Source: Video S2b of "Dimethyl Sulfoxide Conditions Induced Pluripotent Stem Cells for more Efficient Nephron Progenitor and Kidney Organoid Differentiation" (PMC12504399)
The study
The authors give human induced pluripotent stem cells (hiPSCs) a low dose of dimethyl sulfoxide (DMSO) for 24 h before starting a kidney organoid differentiation protocol, and test what this does to the cells and to later differentiation.

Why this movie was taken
It is part of the live imaging of colonies during the DMSO step. The cells are the unmodified LUMC hiPSC line, seeded as single cells on Geltrex and filmed from the third day of culture, here in medium with 1% DMSO. Single brightfield view, no fluorescent marker; grey level reports no molecule. The wavy-edged brightness bands and black borders look like image-stitching artefacts. Stated timing is one image every 20 min over 24 h, but the file has 142 frames, so the true interval is unsure. No clock or scale bar.

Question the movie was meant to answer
Do the number, shape and arrangement of the colonies change during 24 h in DMSO, and if so how?

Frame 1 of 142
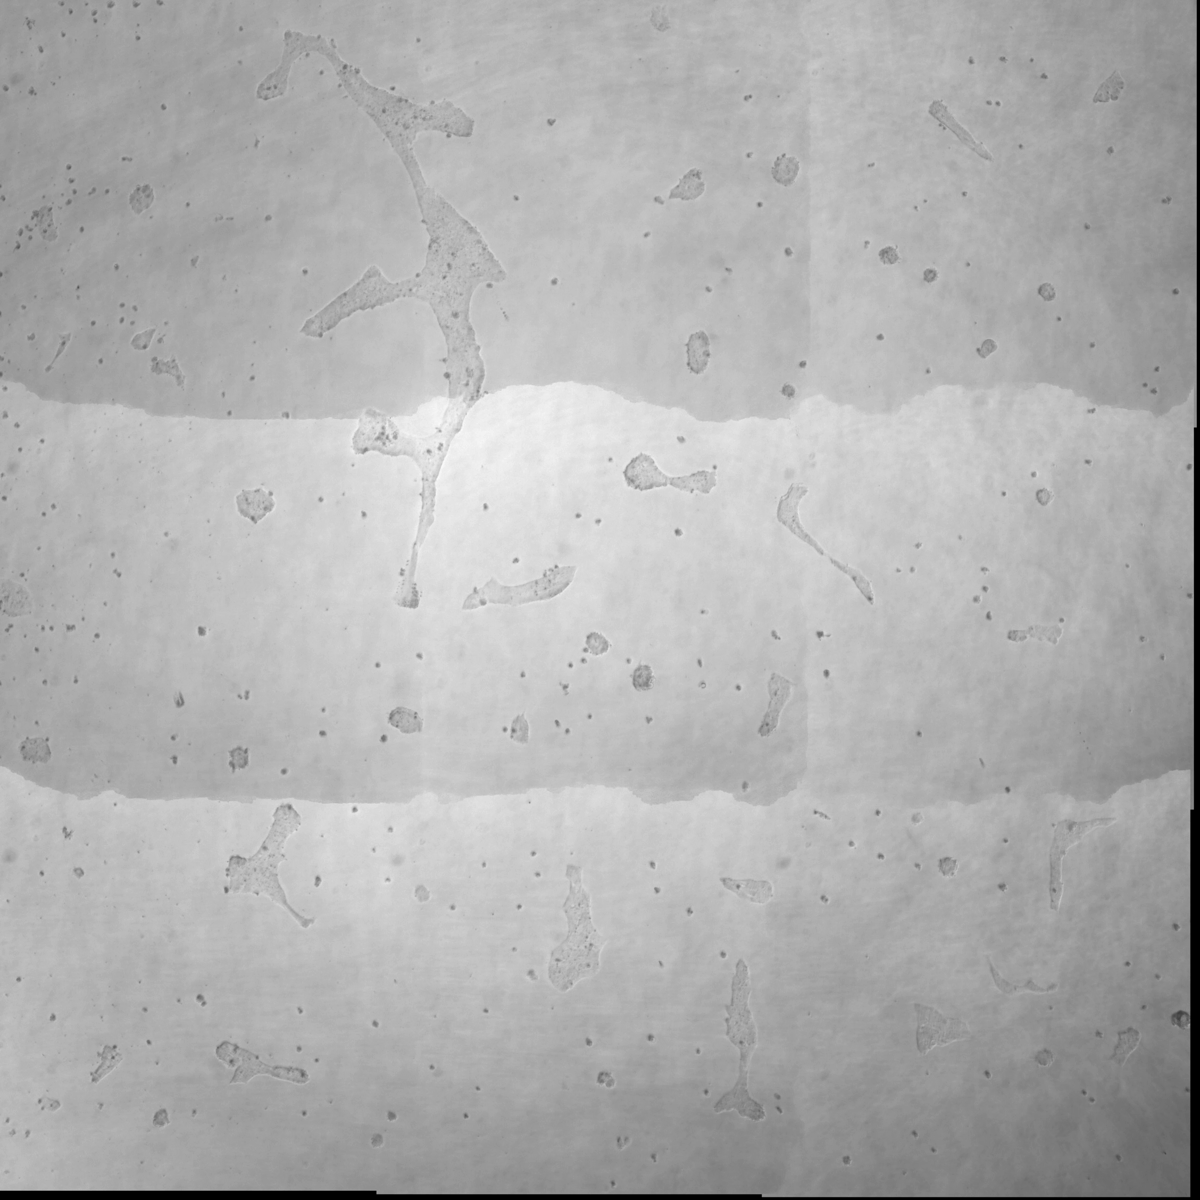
Human iPSCs survive and divide as colonies: E-cadherin joins neighbouring cells into an epithelial sheet, integrins grip the laminin-rich Geltrex, and an actomyosin cable along the colony rim commonly pulls the outline smooth. Colony shape therefore reflects a balance of crawling at the edge, cell-cell tension and crowding by division. In other pluripotent cultures, a day in 1-2% DMSO improves later differentiation and raises the share of cells in G1, without a measured change in cell number in the lines tested (PMC6291069). This movie, probably the 1% dose, asks whether colonies meanwhile grow, merge, round up or break apart.

At the start the culture is sparse, with most of the matrix bare, so colonies have room to spread and migrate. The largest is a branched network whose broad, thin lobes are joined by narrow bridges, probably built when cells seeded singly crawled together and smaller colonies fused. Several others are elongated or dumbbell-shaped, with slender necks that suggest recent joining or stretching between two ends that pull apart; one frame cannot tell which. Small rounded islands look darker and more compact, so their cells probably hold together more tightly or pile up. The many isolated dark specks are probably single or dead cells and debris, since iPSCs survive poorly alone. Any DMSO response has yet to be seen.

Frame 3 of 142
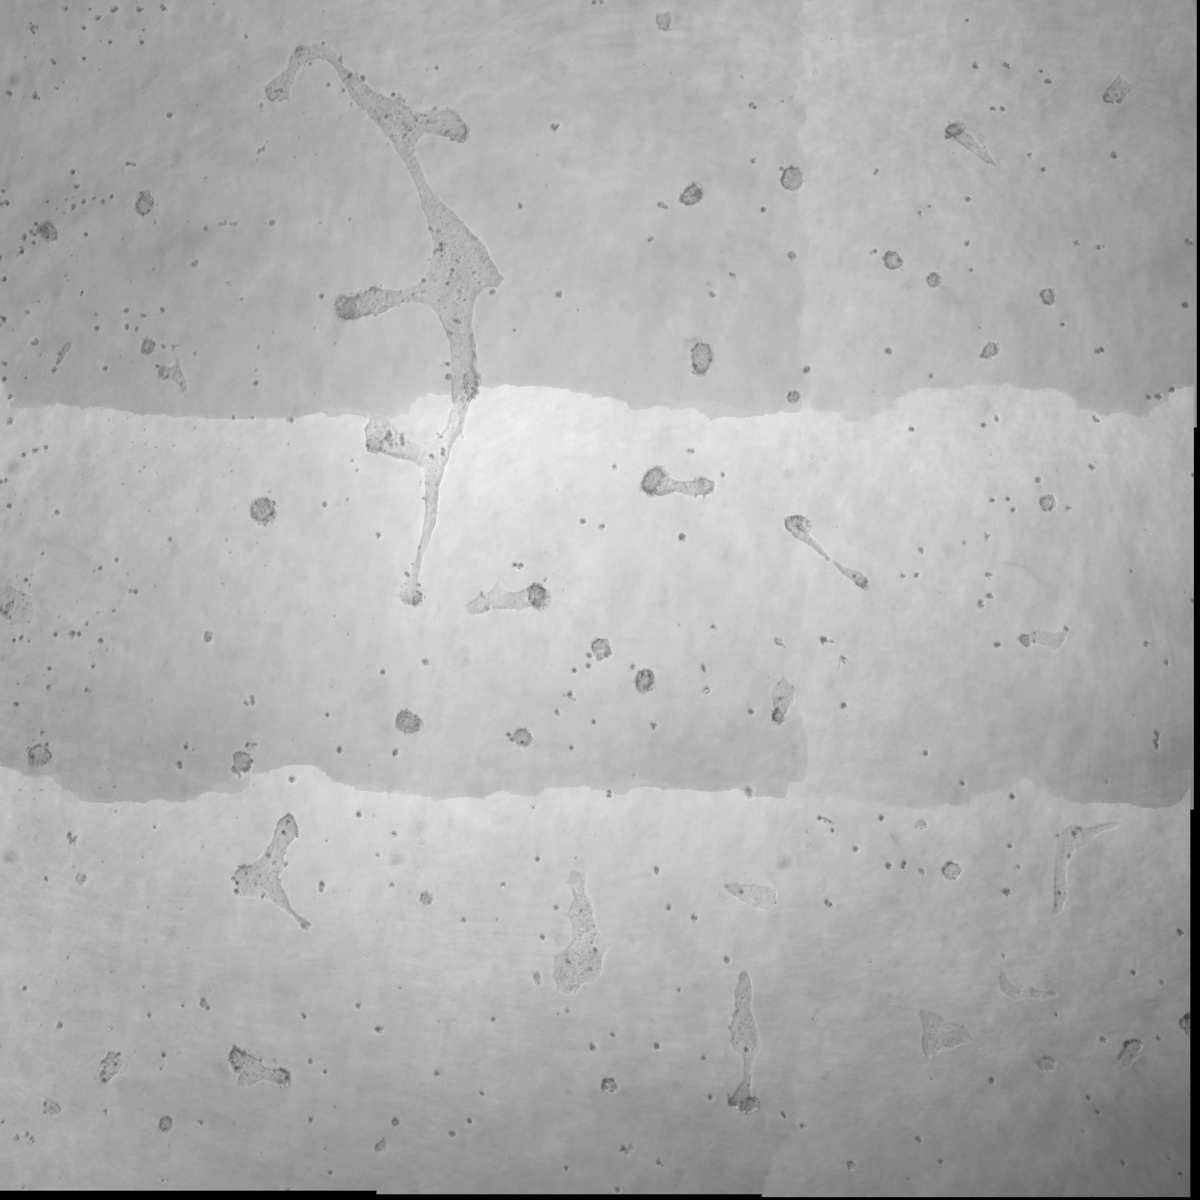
The colonies are contracting: within two frames, probably 20-40 min, free ends let go of the matrix and draw in, and the network loses about a tenth of its area. The network's side arm retracts toward its trunk and its tip gathers into a dark, thick knob, and the curved colony beside the network balls up at one end while the other stays flat. Several small islands become rounder and darker. This is too fast for growth. Actomyosin tension, transmitted through cell-cell junctions, is probably overcoming integrin grip at the tips, so cells pile up rather than separate.

The slender dumbbell shortens as both ends move inward and round up, so its ends are not crawling apart now; the neck holds and carries tension. The network's trunk and bridges also hold, and some thin colonies, such as the triangular one, barely change, so the response is uneven. In the matching movie that file order makes the untreated well, a few small islands also round up at once, probably from handling, but long colonies keep their length and total colony area grows. The tip retraction here therefore fits a DMSO effect better than a general handling shock, although this is one well of each.

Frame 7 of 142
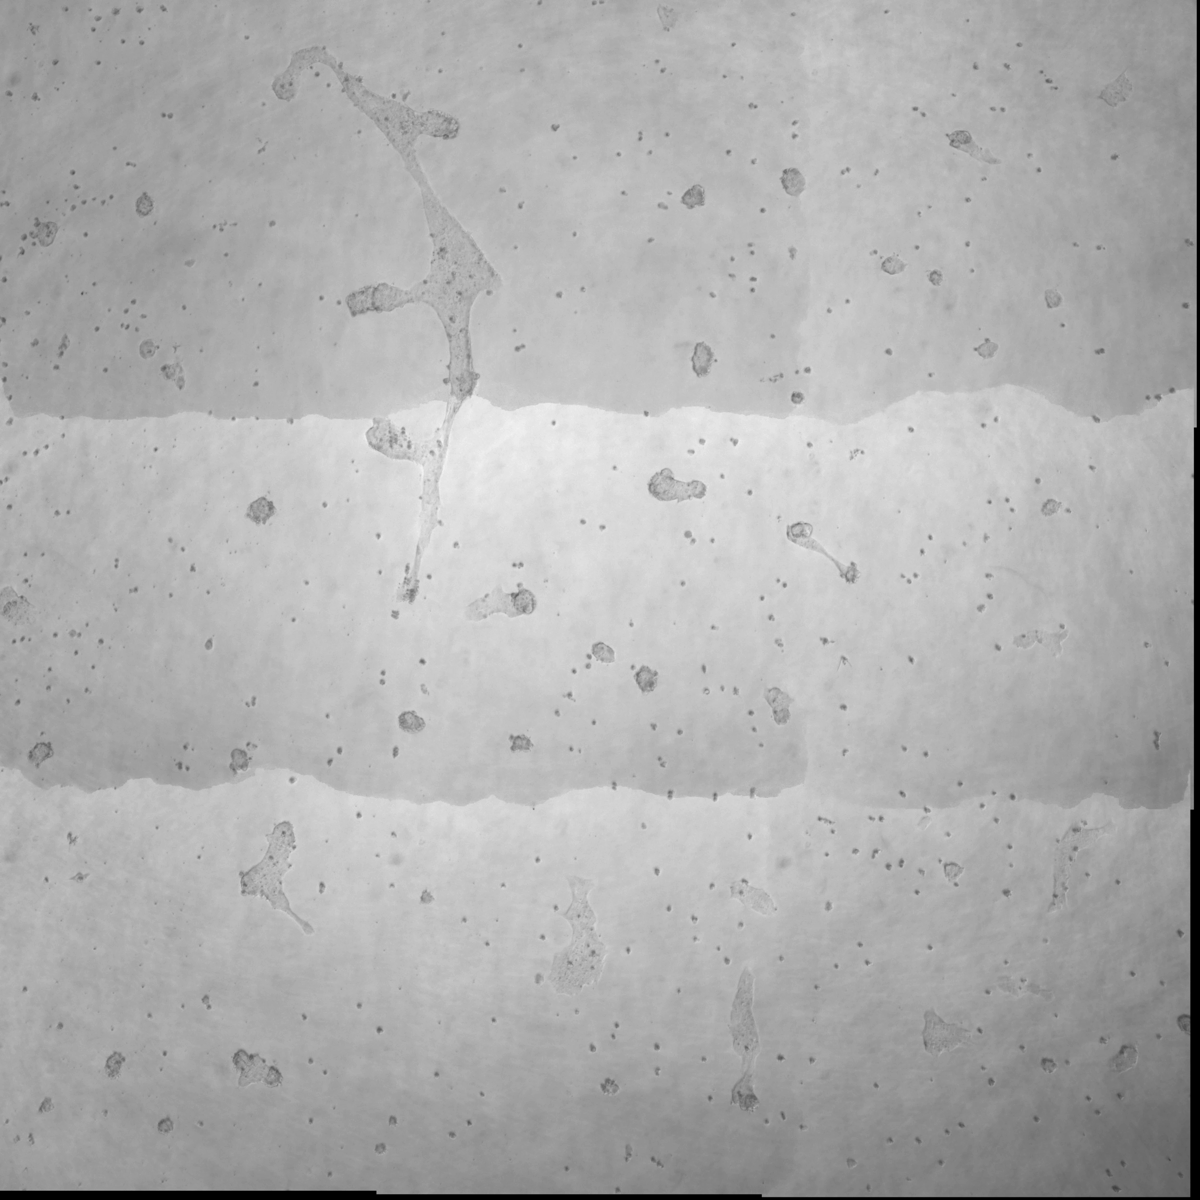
The colonies now diverge: elongated ones keep shortening, while several compact islands relax and flatten. Over these four frames, probably 40-80 min, the two-lobed colony near the centre and the slender dumbbell draw their ends closer, and the first's neck thickens. Cells are therefore being pulled together faster than edge crawling can stretch the bridge, as expected if actomyosin tension acts through intact junctions. Meanwhile, several small islands become paler and more angular, and the knob on the network's side arm broadens, so integrin-based protrusions are probably regaining grip. Small islands in the untreated movie round and relax over the same frames, so this part looks like recovery from handling; the continued shortening of long colonies is not seen there, which points to DMSO.

The thinnest colonies fray: the slender arc near the triangular colony loses its smooth outline and becomes a pale, ragged patch, and the thin angled colony near it pales and roughens at its edges. A small fragment now lies beyond the network's lower tip. More isolated specks appear, probably shed or dying cells settling, not newly divided ones. The network's trunk still holds.

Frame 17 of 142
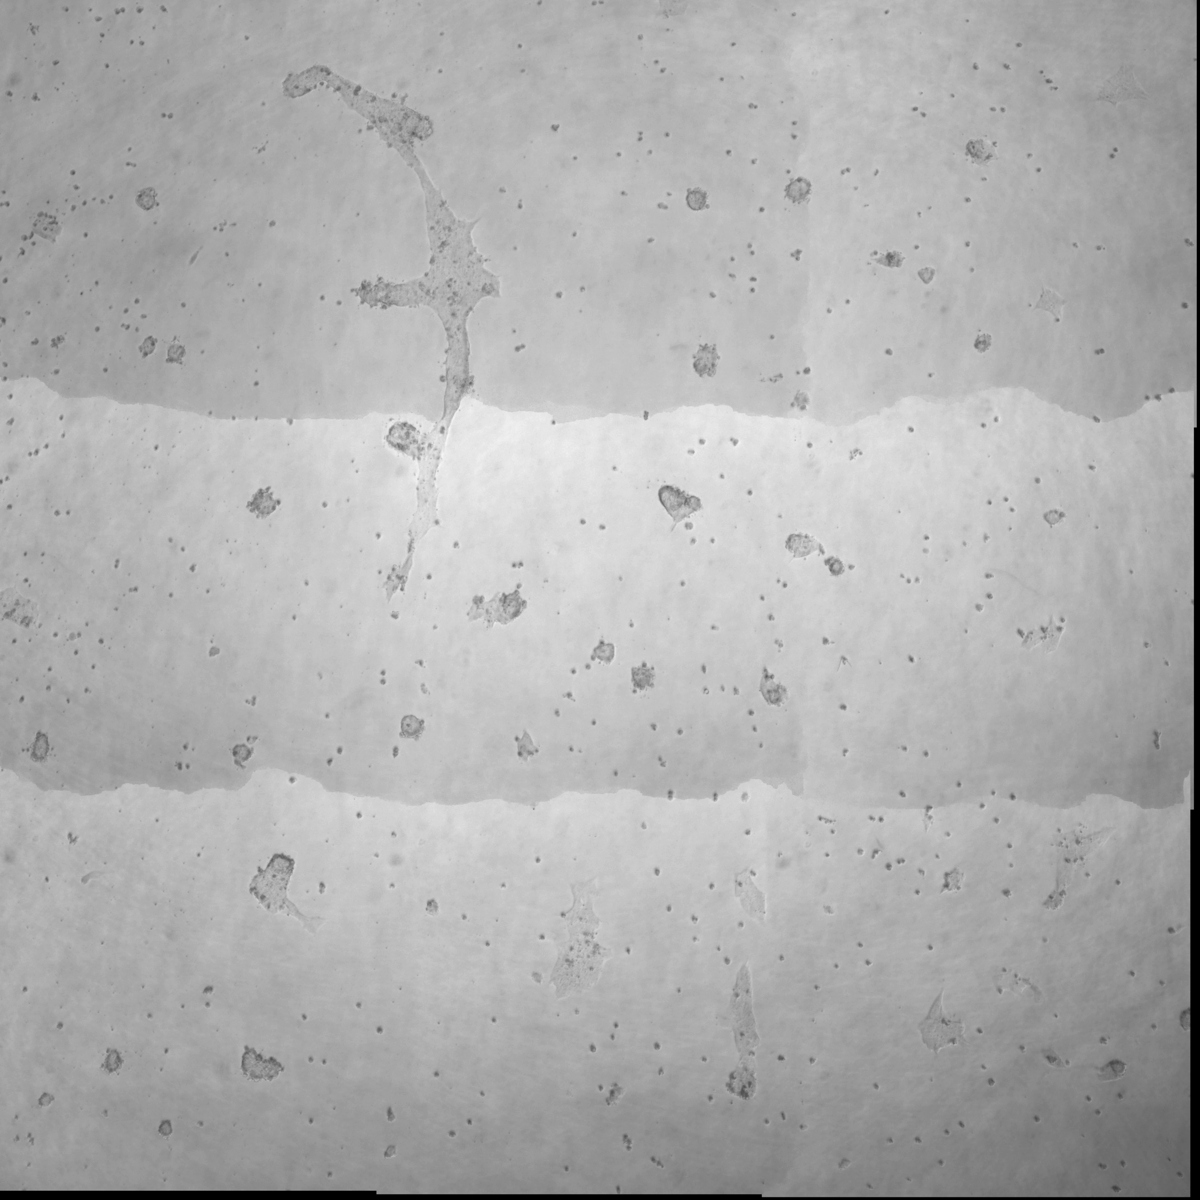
Elongated colonies keep collapsing into compact islands, while their rims begin to bead with rounded cells. Over these ten frames, probably 100-200 min, the two-lobed colony closes into one dense mass, the dumbbell near the culture's lower edge loses its waist, and the tadpole-shaped colony draws in its tail. Untreated colonies flatten and cover more matrix over the same frames, so sustained contraction like this is unlikely to be a handling shock and probably reflects DMSO. The slender dumbbell ends differently: its neck snaps about midway through the interval and leaves two close but separate islands, so one connected colony becomes two without any division.

In the network, the upper knob is pulled into its lobe and the curved end cuts its corner, as a tense cell sheet would. The lower side lobe rounds up while the lower trunk beside it spreads. Small round bodies now stud the rims of several compact islands and the side arm, mixed with fine filaments. They are probably loosening or dying cells pushed out at the edge, with retraction fibres between them. A few thin islands instead flatten into pale, pointed sheets, whose edge cells are probably extending Rac- and actin-driven protrusions to regrip the Geltrex.

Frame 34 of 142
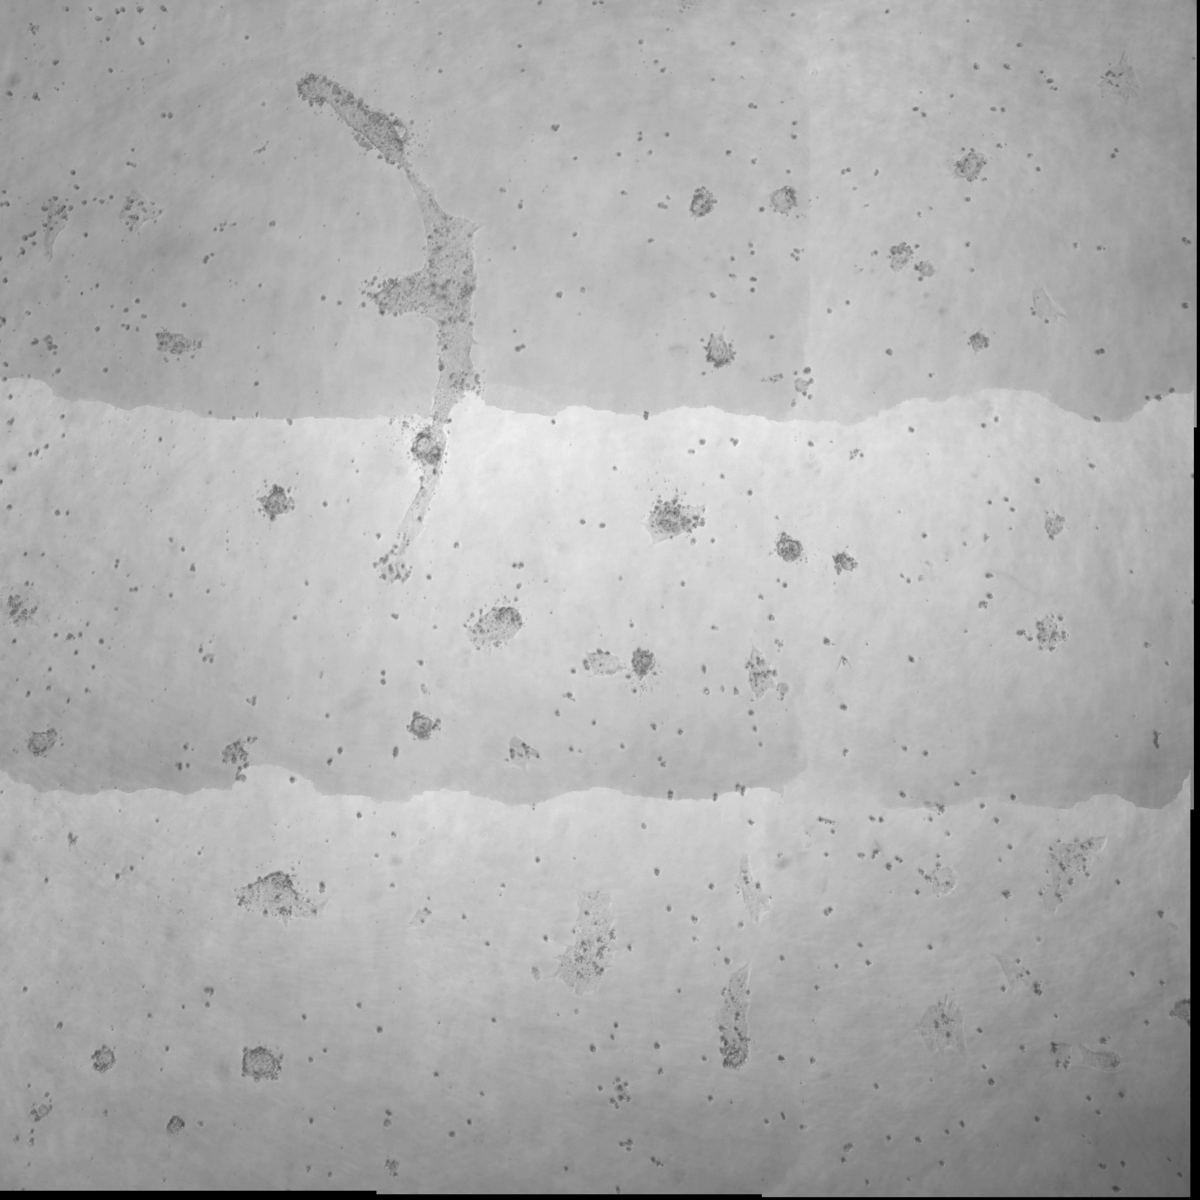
Colonies now shed cells heavily from their rims, while tension keeps tightening the larger ones. Over these 17 frames, probably 3-6 h, the scattered beads at colony edges become halos of small dark round bodies around the densest colony near the centre of the culture, the network's side arm and lower tip, and many islands. The halos build gradually and stay close to each colony, so they come from its edge. They are probably dying cells extruded by their neighbours, but living cells losing E-cadherin contact could look the same without a death marker. Untreated colonies also gather round bodies, though there they lie on sheets that are already spread, so shedding alone is not a DMSO signature.

The network's curved end straightens and its trunk below the side arm widens as that arm shortens. The rounded side lobe of the lower trunk is reeled in along its own bridge until it sits on the trunk. Two neighbouring islands to the network's left pull into one elongated colony early in the interval, so junctions can still form while tension is high. Two other small islands loosen into scattered clusters, lowering colony number by another route.

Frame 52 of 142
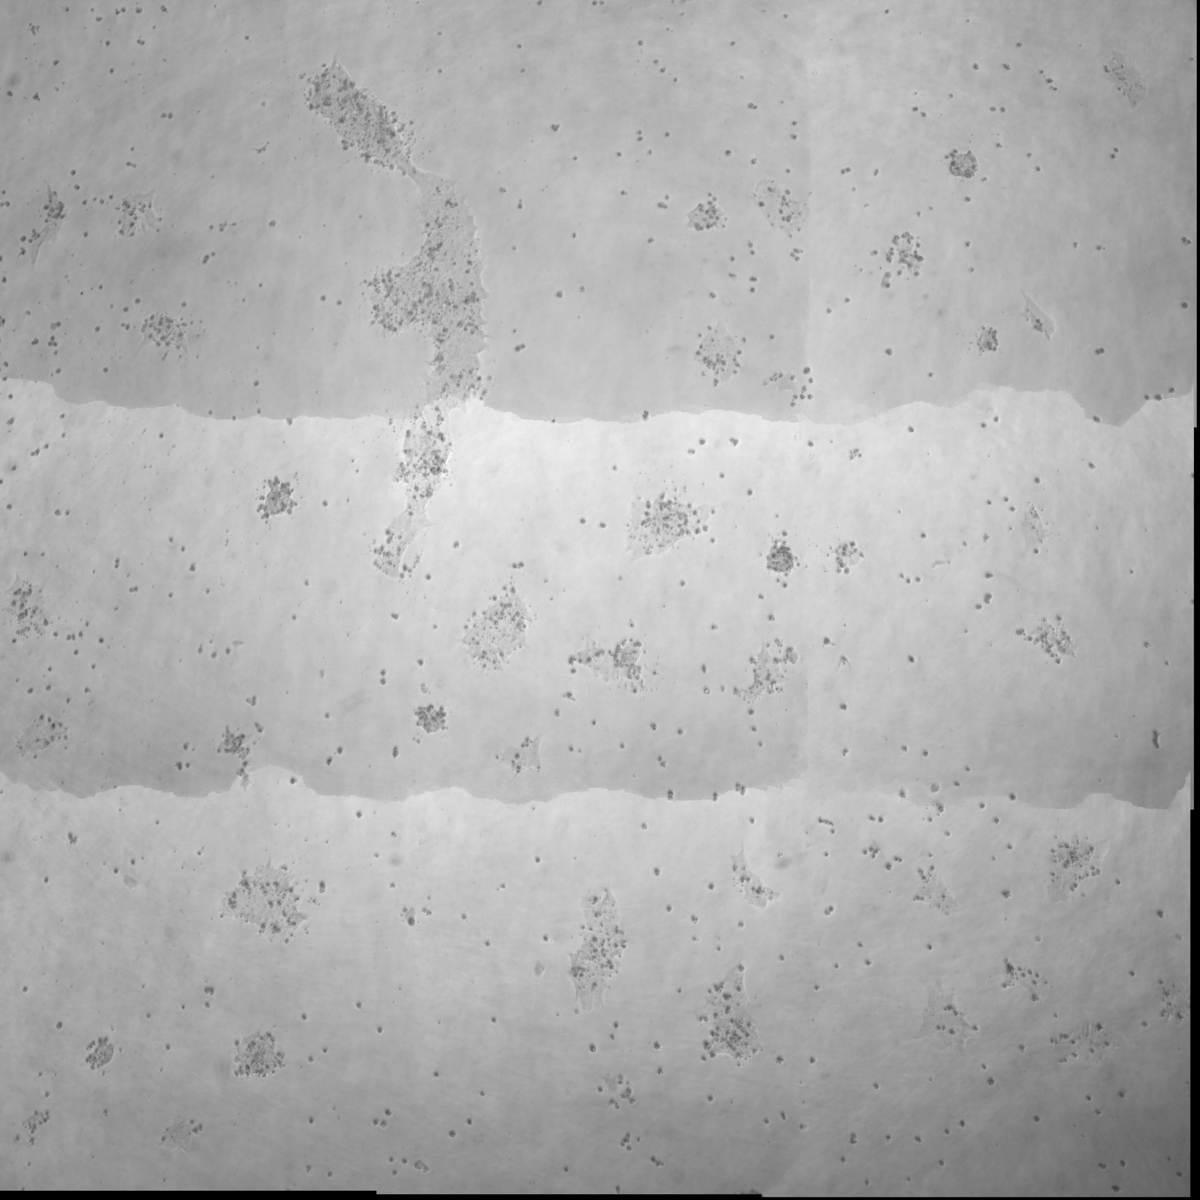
Contraction gives way to spreading: over these 18 frames, probably 3-6 h, most dense colonies flatten back onto the matrix. The curved colony that had balled up at one end opens into a broad, pale oval, the two-lobed colony that had closed into a mass puts out a thin sheet at its base, and the network's trunk and upper lobe widen. These two colonies each grow by over 40% and the network by about a quarter as they thin, too quickly for division alone, so piled cells are probably sliding back into a monolayer as integrin grip outweighs actomyosin tension. The start is staggered, and a few islands stay compact, so each colony seems to switch on its own schedule.

Dark round bodies now dot the spreading sheets as well as their rims, which supports extruded or dying cells lying on top, though mitotic rounding could add some. The side lobe on the network's lower trunk spreads back into it, and the flat-and-compact pair near the centre becomes one colony, so spreading lowers colony number by fusion. The tightening I described at frame 34 was therefore reversible rather than a steady collapse. Untreated colonies were already spreading within the first frames, so this late start fits adaptation to DMSO better than recovery from handling.

